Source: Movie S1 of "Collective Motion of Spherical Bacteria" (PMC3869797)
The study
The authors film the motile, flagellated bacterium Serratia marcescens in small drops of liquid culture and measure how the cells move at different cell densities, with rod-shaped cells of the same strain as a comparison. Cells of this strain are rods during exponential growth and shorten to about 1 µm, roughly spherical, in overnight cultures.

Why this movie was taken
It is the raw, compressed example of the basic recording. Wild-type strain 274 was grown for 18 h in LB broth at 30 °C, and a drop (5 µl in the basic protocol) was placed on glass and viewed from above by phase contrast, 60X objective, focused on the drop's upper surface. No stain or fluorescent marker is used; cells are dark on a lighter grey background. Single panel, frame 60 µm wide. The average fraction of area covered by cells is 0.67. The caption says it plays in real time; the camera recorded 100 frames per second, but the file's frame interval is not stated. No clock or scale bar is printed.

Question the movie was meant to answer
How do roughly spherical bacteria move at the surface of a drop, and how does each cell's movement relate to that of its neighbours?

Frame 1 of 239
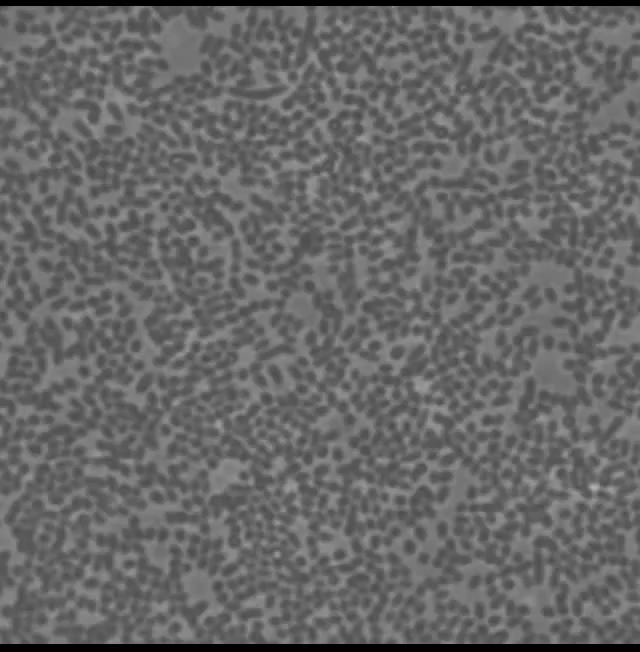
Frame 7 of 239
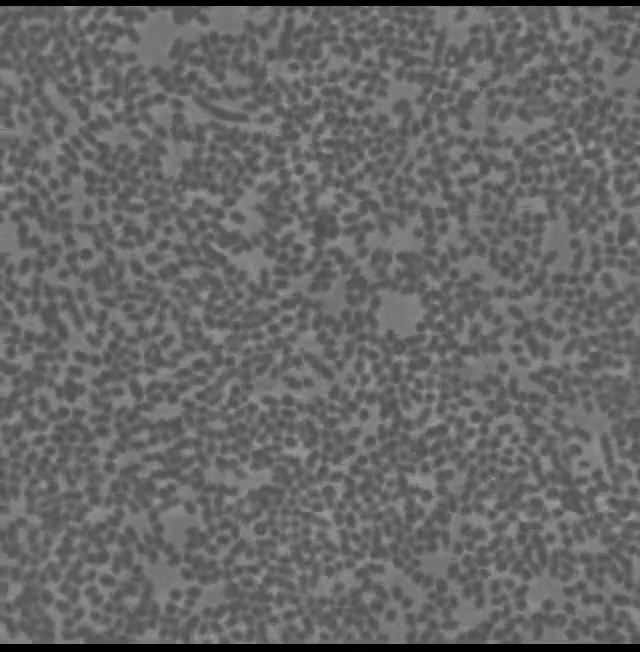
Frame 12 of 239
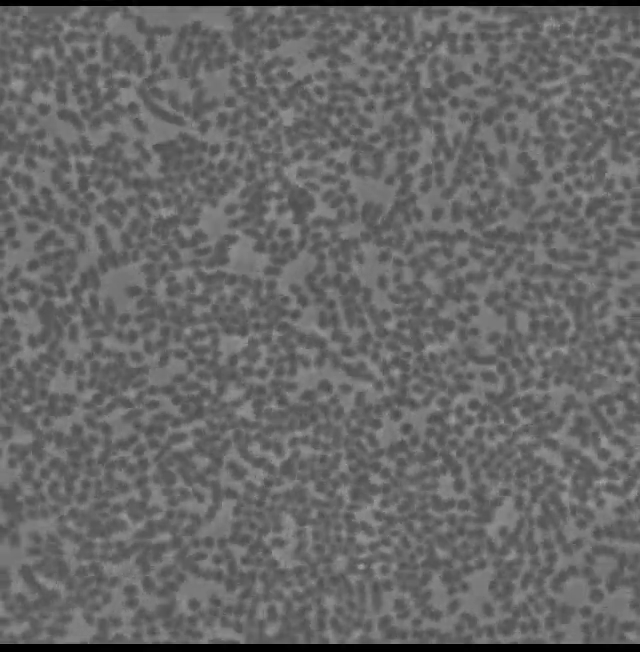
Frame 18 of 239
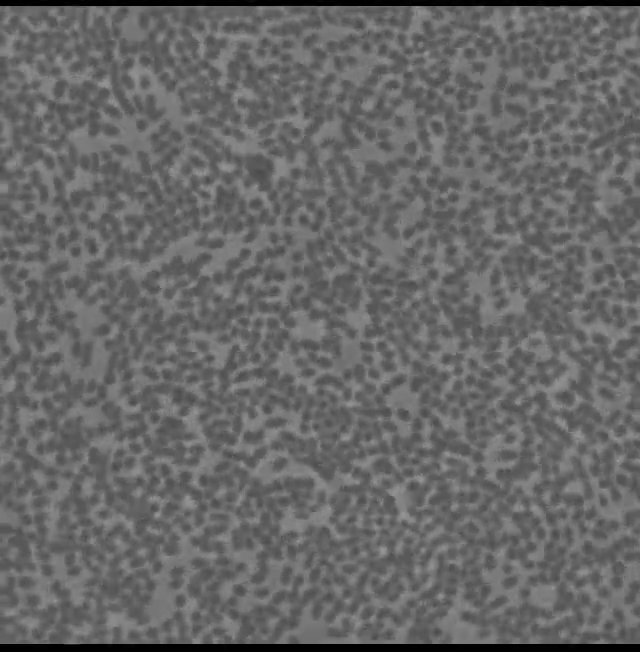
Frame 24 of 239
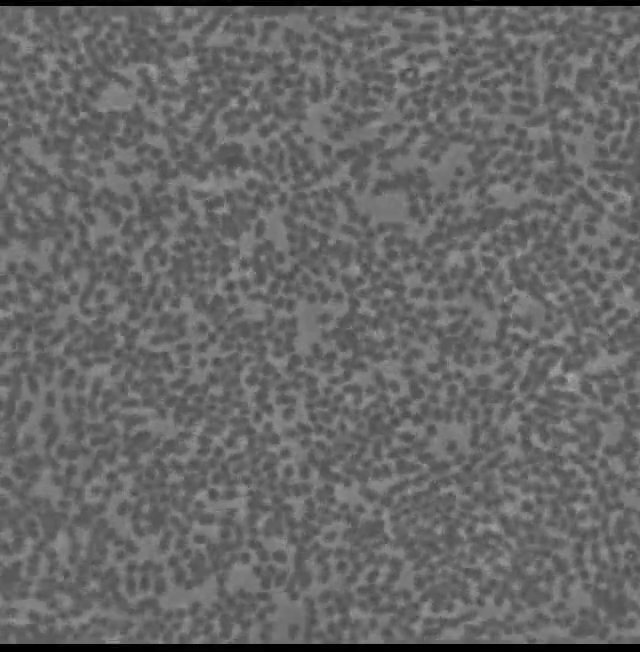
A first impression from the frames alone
Nearly spherical cells form coherent, short-lived swirls without a shared body axis. Seen: neighbouring cells share direction over about 10 µm, many cell lengths, while short bodies show almost no common axis beyond 3-5 µm. Swirls turn both ways, are replaced within tens of frames, and do not jam at 0.67 coverage. Known: rod swarms are usually explained by side-to-side alignment, and contact-only models of short self-propelled bodies tend to jam. Inference: flagella-stirred flow probably carries velocity agreement without body alignment. Hidden flagellar bundles could still supply an unseen polar axis.

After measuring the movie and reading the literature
Oval bacteria swirl together, bodies barely lined up
In one movie, short oval bacteria at the surface of a drop share their direction of travel with neighbours about ten cell lengths away, although their bodies point almost at random, even relative to the stream that carries them.

The swirls are real, and they are the paper's own headline. Direction of travel is shared over about 10 µm (mean cosine 0.45 at 10 µm, 0.31 after removing the frame mean). Fig 5A shows practically the same value. Tracked cells give a similar curve, although only 39% were matched and PIV guided the matching. Swirls turn both ways equally, change within tens of frames, and hardly any region stands still.

What causes the shared motion is untested: there are no tracers, flagellar labels, rod or immotile movies.

The part I did not find in the paper is the body axis. In 24,694 cell measurements from 39 frames of this one movie, cos2 correlation of body axes is 0.06 at 1 µm and 0.02 at 5 µm, against 0.44 at 5 µm for the equivalent velocity measure. It is small, not zero. A planted axis field at the same positions and realistic elongation was readily detected (0.36 at 5 µm). The near-null therefore holds for oval cells; for the roundest fifth the axis is poorly defined. The longer cells align with close neighbours (0.18 at 1 µm), as contact would predict. Axes follow the stream only weakly (cos2 0.01-0.085), though the bias is positive beyond two standard errors in 4 of 5 classes.

One correction: the text gives aspect ratio below 1.1, but 1,322 well-separated measurements have medians of 1.36-1.43, while synthetic discs measured the same way give 1.13. Fig 1A also shows oval cells. Dividing cells and compression may contribute. The file skips frames irregularly, so times are not given in seconds.

Shared, nearly incompressible flow is my preferred mechanism: divergence is 0.37 of vorticity. A packed layer would give that too. Drop-scale flow is unlikely: time-averaged drift is small and the paper's immotile mutants do not swirl. Hidden flagellar alignment stays open. Against it, 1,222 tracks of elongated cells persist more along than across their body axis (0.40 versus 0.18 px2), but only 2 of 4 classes show this separately and the smaller set was mixed.

In swarms, cell axis, motion and flow are reported rarely to differ by large angles (PMC6419441), so the decoupling here is a contrast worth recording. E. coli work favours hydrodynamic coupling (PMC6877613). Fig 3, 4 and 6 were read by caption only. Overall: observation confirmed, mostly already in the source paper, with a measured near-null for body axes and a shape correction as additions. Decisive tests: fluorescent flagella and fluid tracers on the raw 100 fps recordings, with the paper's rods analysed the same way.

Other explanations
1. Drop-scale or evaporation flow carrying passive cells: about 3%. Against: vorticity of both signs in equal amounts; whole-movie mean about 0.36 px per step against a speed of 5.7 px; immotile cells only Brownian in the paper's text. For: instantaneous frame mean is 0.43 of the mean speed, but it changes direction, as expected when swirls are nearly frame-sized.
2. Hidden polar order of flagellar bundles: about 20%, not testable without a flagellar label. Against: 1,222 tracks above aspect ratio 1.35 (42 runs) persist more along than across the body axis relative to the stream (0.40 v 0.18 px2, difference CI 0.10-0.33), suggesting thrust follows the body. But only 2 of 4 aspect-ratio classes exclude zero in a check, 1 of 4 in the smaller set of a check, where class 1.6-2 showed no difference. Segmentation bias could contribute.
3. Contact pushing in a packed layer: about 17%, probably contributes. For: coverage 0.67, alignment of longer cells at 1-3 µm. Against: the paper reports swirling at low coverage.
4. Alignment missed by segmentation: about 3% for oval cells (controls); open for the roundest 20%.
5. PIV smoothing: excluded as main cause; window 3.75 µm, correlation reaches 15 µm and tracked cells agree, with the caveat that tracking was PIV-guided.

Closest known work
Nearest: PMC3869797 (source, opened): same swirls and correlation length; it treats cells as spheres and does not measure body axes. Left as new: the body-axis correlation, the axis-versus-stream angle, and the aspect ratio of about 1.4.
PMC6419441 (review, opened at passages): steric models in which short particles jam; in a swarm, large angles between flow, cell motion and cell axis are very rare (citing Ryan 2016, not opened). Here axis and flow are nearly unrelated.
PMC6877613 (Colin 2019, opened at passages): E. coli collective swimming mainly hydrodynamic, vortex size independent of cell length; no axis correlation in the passages read.
PMC4613199 (opened at passages): bead PIV in a B. subtilis swarm; no body axes in the passages read.
PMC7584633 (abstract only): theory from discs to ellipsoids.
Ilkanaiv 2017: seen only as a citation.

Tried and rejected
First PIV with a 7 px search limit clipped fast steps; redone at 18 px (a check gave no output). Window smoothing checked with tracked cells. Motion blur as the main source of elongation rejected because axes barely follow velocity (the weak positive bias leaves room for a little). Segmentation bias: discs give 1.13, real cells about 1.4; the 4-9% of cells below 1.1 is not a fair count, since true discs also mostly measure above 1.1. Self-motion along the body axis: mixed in 18 runs, pooled positive in 42 runs but in only 2 of 4 classes; kept as tentative. Lifetimes in seconds not given because of irregular frames.

